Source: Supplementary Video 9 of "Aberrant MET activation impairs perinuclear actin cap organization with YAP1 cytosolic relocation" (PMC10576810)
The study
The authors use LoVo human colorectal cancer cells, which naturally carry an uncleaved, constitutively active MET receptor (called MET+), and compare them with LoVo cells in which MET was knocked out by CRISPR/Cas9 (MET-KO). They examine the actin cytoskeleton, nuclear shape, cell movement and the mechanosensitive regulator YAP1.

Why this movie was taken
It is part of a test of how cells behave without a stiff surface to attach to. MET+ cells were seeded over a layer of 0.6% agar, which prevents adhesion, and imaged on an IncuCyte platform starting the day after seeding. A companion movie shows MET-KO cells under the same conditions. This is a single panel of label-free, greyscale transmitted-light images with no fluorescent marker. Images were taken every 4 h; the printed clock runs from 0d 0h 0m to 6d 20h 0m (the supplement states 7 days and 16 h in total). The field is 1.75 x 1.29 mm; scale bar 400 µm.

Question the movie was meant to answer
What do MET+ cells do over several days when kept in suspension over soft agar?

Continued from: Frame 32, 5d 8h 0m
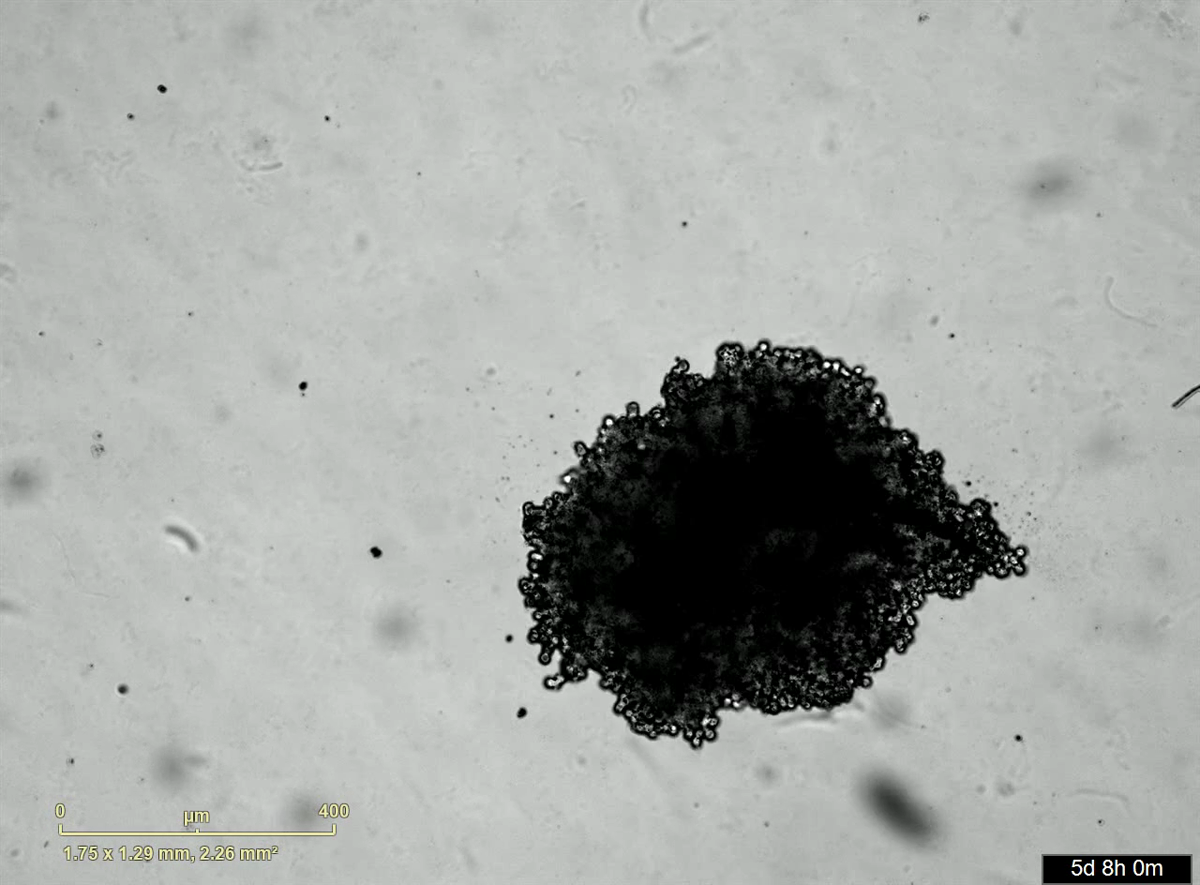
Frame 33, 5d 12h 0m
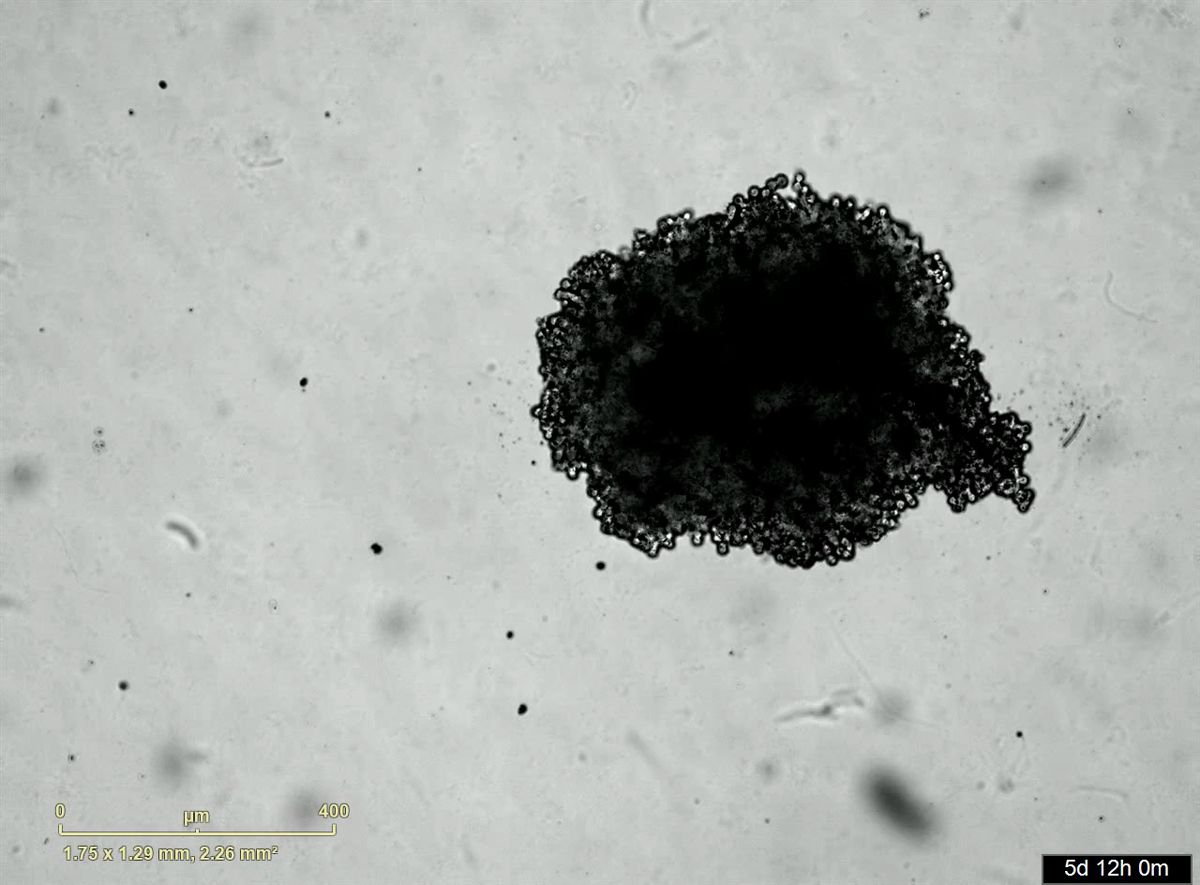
The MET+ aggregate stays cohesive and is still expanding while it is carried and its edge is reshaped. The mass moved about 240 µm and turned roughly 20 degrees. The cuff and blunt lobes turned with it, so much the same face is in view, yet the outline is about 6 percent larger than at 5d 8h. The opaque core did not widen with it, so the gain lies in the paler outer cells. Division there, probably MET-supported, is the simplest reading, with slight flattening as an alternative.

The cuff is blunt again with a deeper notch on one side. This back-and-forth since 5d 4h suggests tilt or flexing at a narrow junction more than steady spreading along the fibre. The narrow stalk opposite the cuff is no longer distinct; its cells may have been drawn into the rim, detached or tilted out of view.

The uncovered agar carries few particles, so there is little sign of heavy shedding there. Fine particles still flank the mass in its new position, probably swept along by moving medium.

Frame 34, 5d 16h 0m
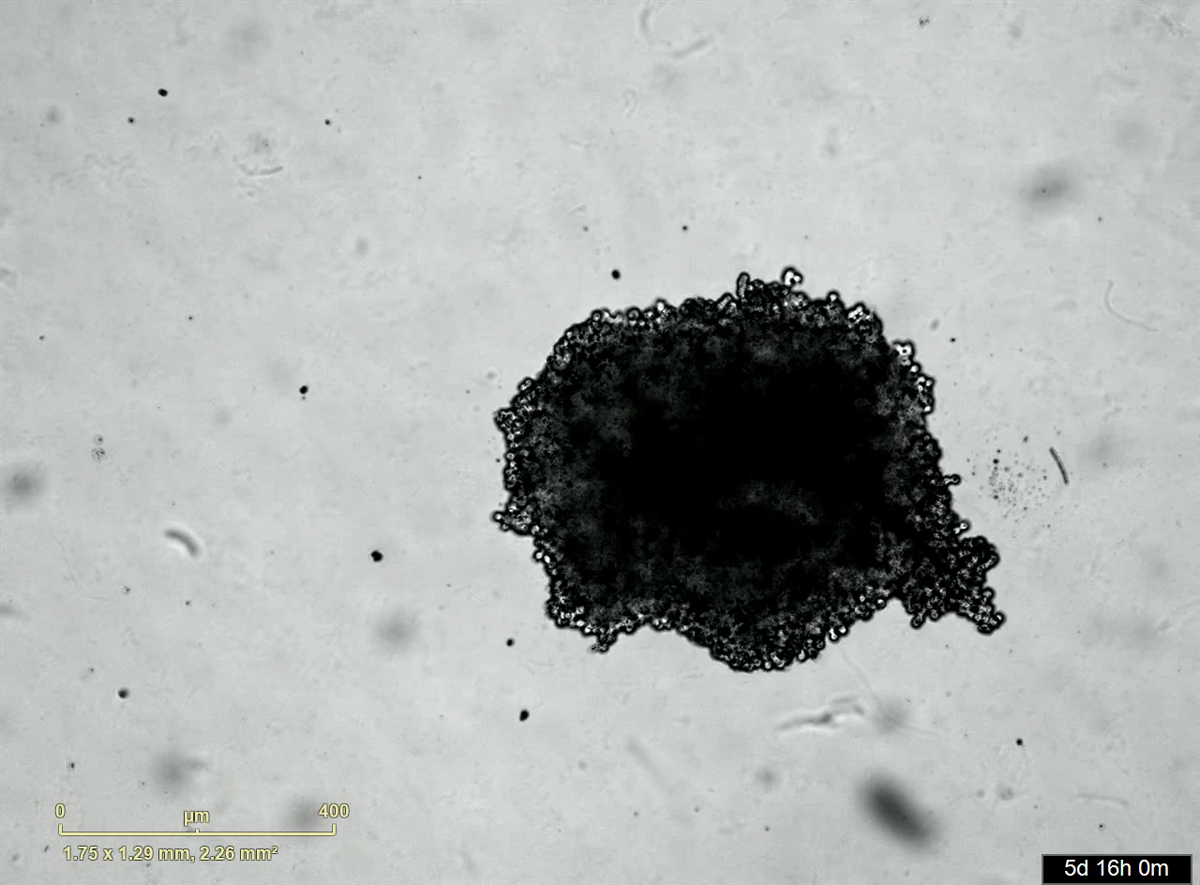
The MET+ aggregate is still one cohesive tissue, and this interval gives a clean look at its growth. It moved roughly 150 µm but turned only a few degrees. The cuff, the stalks on the far rim and a paler patch in the core all kept their relative places, so the same face is in view. Even so, the outline is about 4 percent larger than at 5d 12h, with no docking seen. That favours continued division, probably MET-supported, over a change of viewing angle, though flattening could help because the opaque core did not spread.

The rim is changing locally without net rounding. One shoulder has straightened as a shallow indentation filled in, while a notch has deepened between two lobes on the opposite side, where a small bud now hangs. Cells are probably sliding across weak contacts, with slight tilt contributing.

The fine particles that lay beside the cuff at 5d 12h moved roughly 120 µm, in much the same direction as the aggregate, while distant bodies stayed put. They are probably old death products carried in local flow, and show no clear new shedding.

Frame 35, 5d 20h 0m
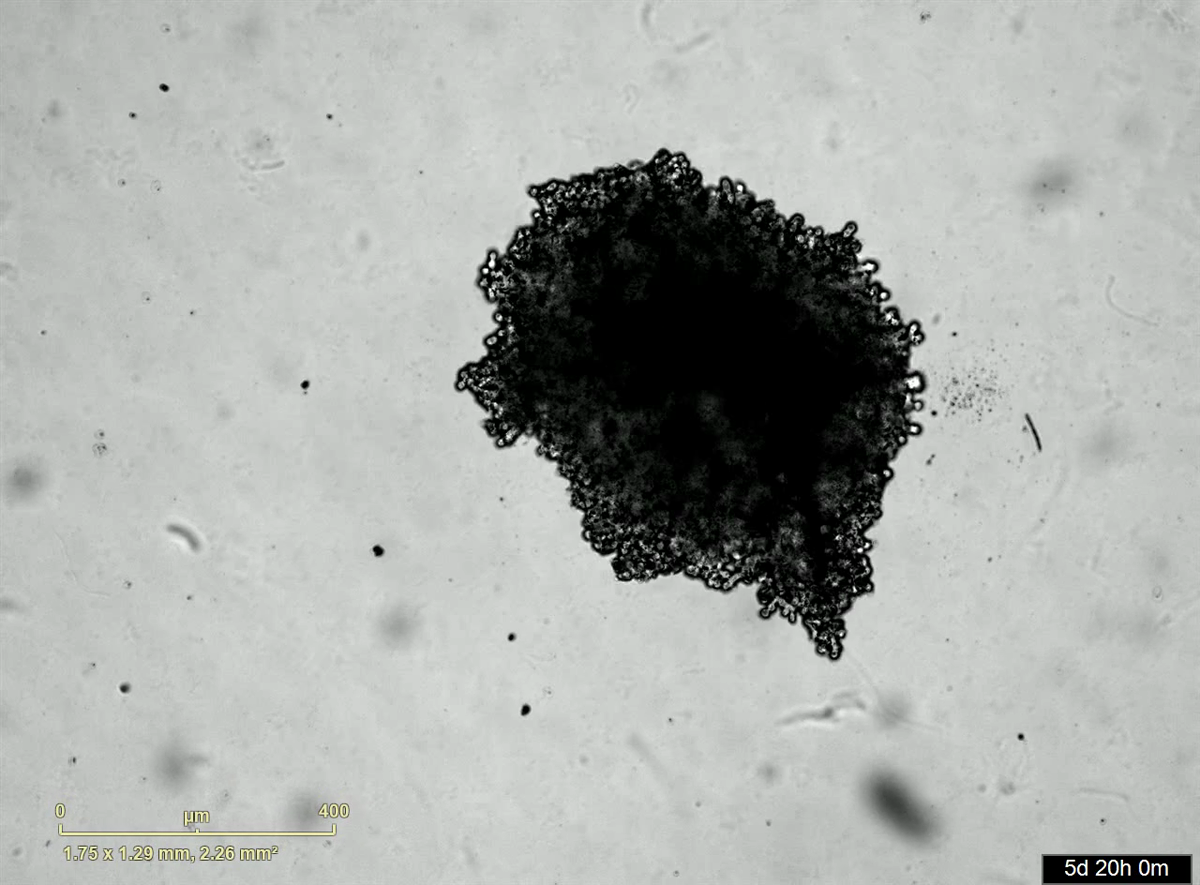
The MET+ aggregate stays cohesive and keeps growing. It moved about 150 µm and turned roughly 35 to 40 degrees, and the cuff, the far-rim stalks and the main corners all turned together, so the same face is in view. Its outline is about 5 percent larger than at 5d 16h and the light-blocking core has spread as well. MET-supported division would explain both, though slight tilt or packed dead cells could add to the darkening.

The edge remains active. The small bud seen at 5d 16h now sits on a more prominent lobe beside a clear notch, and rounded cells and short stalks stand out along much of the rim. Weak contacts there probably let cells shift outward, perhaps helped by division. The cuff has tapered again, with its side notch shallower. A dark streak running into it may be the fibre, now largely buried in cells.

The fine particles beside the mass again moved about 150 µm in its direction while other bodies stayed put, so local flow probably carries particles and aggregate together.

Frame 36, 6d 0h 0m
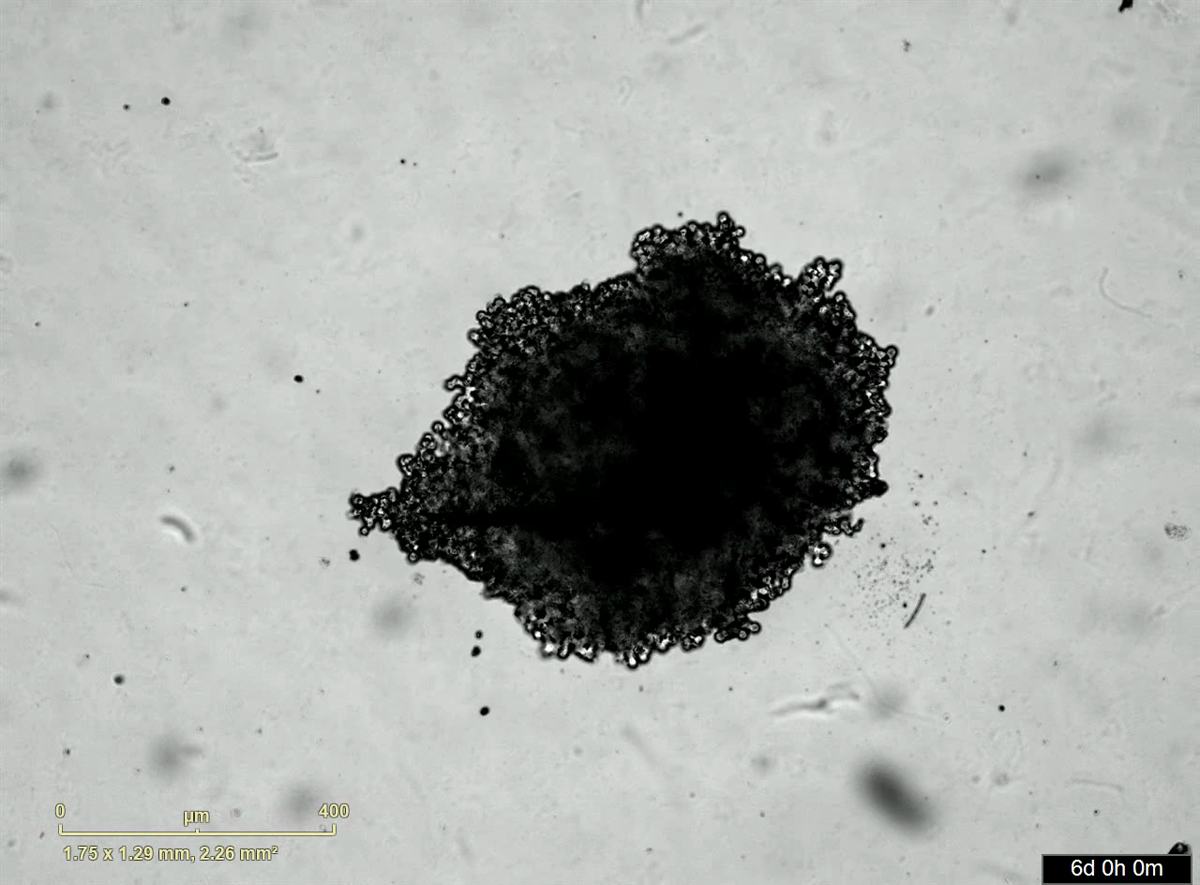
The MET+ aggregate made one of its larger recent turns without visibly losing cohesion, and it is still growing. The cuff swung through roughly 105 degrees while the body shifted about 120 µm. The blunt lobe, its neighbouring notch and the next bud kept their order, so the same face is in view. The outline is about 4 percent larger, in line with recent intervals, which fits continued MET-supported division, while the opaque core changed little.

The dark streak turned with the cuff and now shows as a straight line running deep into the tissue, strengthening the reading of a buried fibre, still without visibly spread cells. The cuff ends in a narrow knob, and the bud beyond the notch stands out more, as weak rim contacts or a slightly new angle would allow.

The fine particles swept around the aggregate in the same direction, but only through about 25 degrees, while distant bodies barely moved. A local swirl could have turned the tissue, or the tissue could have dragged the particles. The rigid turn of cells and fibre together makes passive motion more likely than coordinated cell migration, but images 4 h apart cannot settle it.

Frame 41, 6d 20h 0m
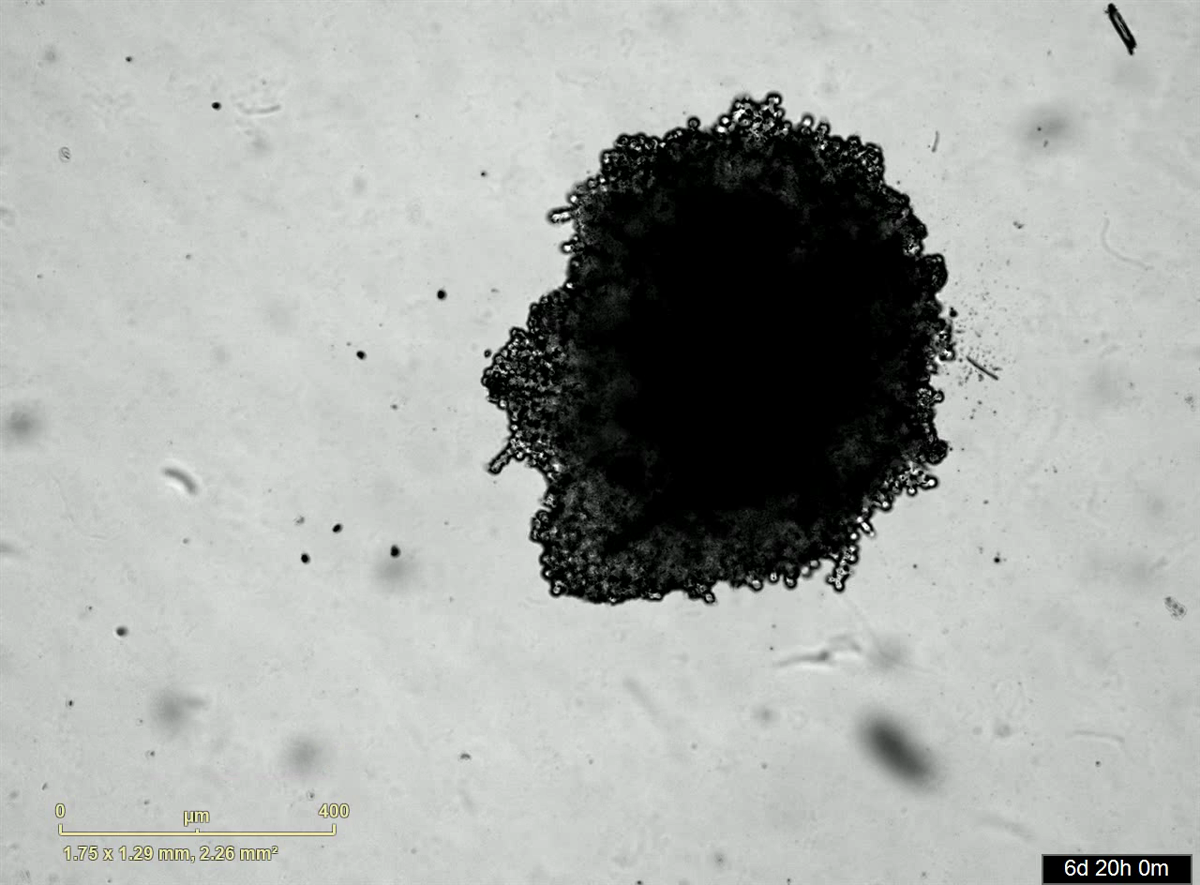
The MET+ tissue is still expanding and ends the movie as one cohesive body, but the expansion is slowing. Over 20 h its silhouette enlarges by roughly 12 percent, to about 0.37 mm², in steps that fall from about 3 percent to about 1.5 percent per 4 h. Meanwhile the core that blocks light spreads by about half, much of it in the last 4 h. Division without anchorage, probably MET-supported, would explain the enlargement. The slowing could mean that deep cells are short of oxygen and nutrients or dying, or that growth now adds thickness; tilt could add to the last darkening.

The pointed cuff persisted through 8h, broadened by 12h and now forms a blunt corner. The dark streak still marks its fibre, and the broadening survived another half turn, so cells are probably packing around it, despite the earlier back-and-forth. The lobe beyond the notch stands out more and rim cells still form short stalks, so rounding remains incomplete.

Neighbouring particles and a loose fibre shifted too, suggesting passive turning. Across the movie, aggregation and continued enlargement outweighed visible loss; MET's contribution requires the MET-KO comparison.

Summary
LoVo cells without a stiff surface cannot build the usual spread adhesions, so they are left mainly with cell-cell contacts, probably cadherin-based, and whatever survival signals they generate. At 0d 0h the MET+ cells were rounded, in scattered small groups and one branched aggregate. By 0d 12h one cohesive mass dominated, probably because flow or settling brought groups together and cell adhesion and cortical tension held and tightened them. It apparently captured further clusters up to about 2d 20h.

From 0d 20h the silhouette was larger at every step, however the mass was turned: about 0.06 mm² at 2d 0h, 0.19 mm² at 4d 8h and 0.37 mm² at 6d 20h. From 2d 20h to 5d 8h its area doubled in about 38 h, with little docking seen, so division probably supplied much of the gain. A small isolated cluster also grew from about four cells to eight or more over roughly a day and a half with nothing seen joining it. Expansion then slowed, to about 2 percent per 4 h in the last day, while the opaque core kept spreading. The mass drifted and turned repeatedly, mostly passively, without breaking up. Scattered particles suggest some death.

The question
MET+ cells kept over agar gather into one cohesive aggregate, stay rounded, and continue enlarging for almost a week instead of dispersing or dying en masse. The movie answers the question clearly for aggregation, persistence and enlargement of the outline, but only partly for cell number and survival: no divisions are resolved, thickness is unknown, and dead cells could hide in the core.

In the companion MET-KO movie, cells also gathered within the first day, so gathering itself does not need MET. They formed a gapped, loose field that repeatedly separated into pieces, and their summed outline fell from about 0.12 mm² at 0d 20h to about 0.06 to 0.07 mm² late on. That supports a role for MET in compact cohesion and growth, in line with other work in which an activated MET gave intestinal epithelial cells anchorage-independent growth and resistance to anoikis [PMC4234027]. Compaction could account for some of the KO decline. One field per genotype, with unequal starting cell numbers, cannot prove it; replicates, MET inhibition and re-expression would.

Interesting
First, the aggregate never became a smooth spheroid: at 5d 8h and 6d 20h its rim still carried round cells and short stalks. This could mean low tissue surface tension or weak rim junctions, perhaps with outward division. The roughness is certain, the cause is not. E-cadherin and phospho-myosin staining, aggregate compression tests and MET inhibition would help.

Second, expansion slowed after about 5d 8h while the light-blocking core grew beneath a translucent rim. The core may be extra cell layers, or a hypoxic, dying centre, with buried fibres adding a little. In other colorectal spheroids, hypoxia appears above about 200 to 300 µm, dead cores above about 500 µm, and proliferation persists in the outer layers [PMC5352092], and this mass exceeds both sizes in outline. I am confident of the slowing and darkening, unsure of their meaning. Sections stained for Ki-67, cleaved caspase-3 and a hypoxia probe, plus optical thickness measurements, would separate these.

Third, cells enclosed a short fibre by 2d 4h, and a long fibre that arrived at 2d 16h already carrying rounded cells was later buried too, but none visibly spread. They may be held mainly by neighbours rather than by integrin adhesion, with moderate to low confidence, because the fibres' surface is unknown. Adding coated and uncoated fibres, then imaging paxillin and YAP1, would test this.

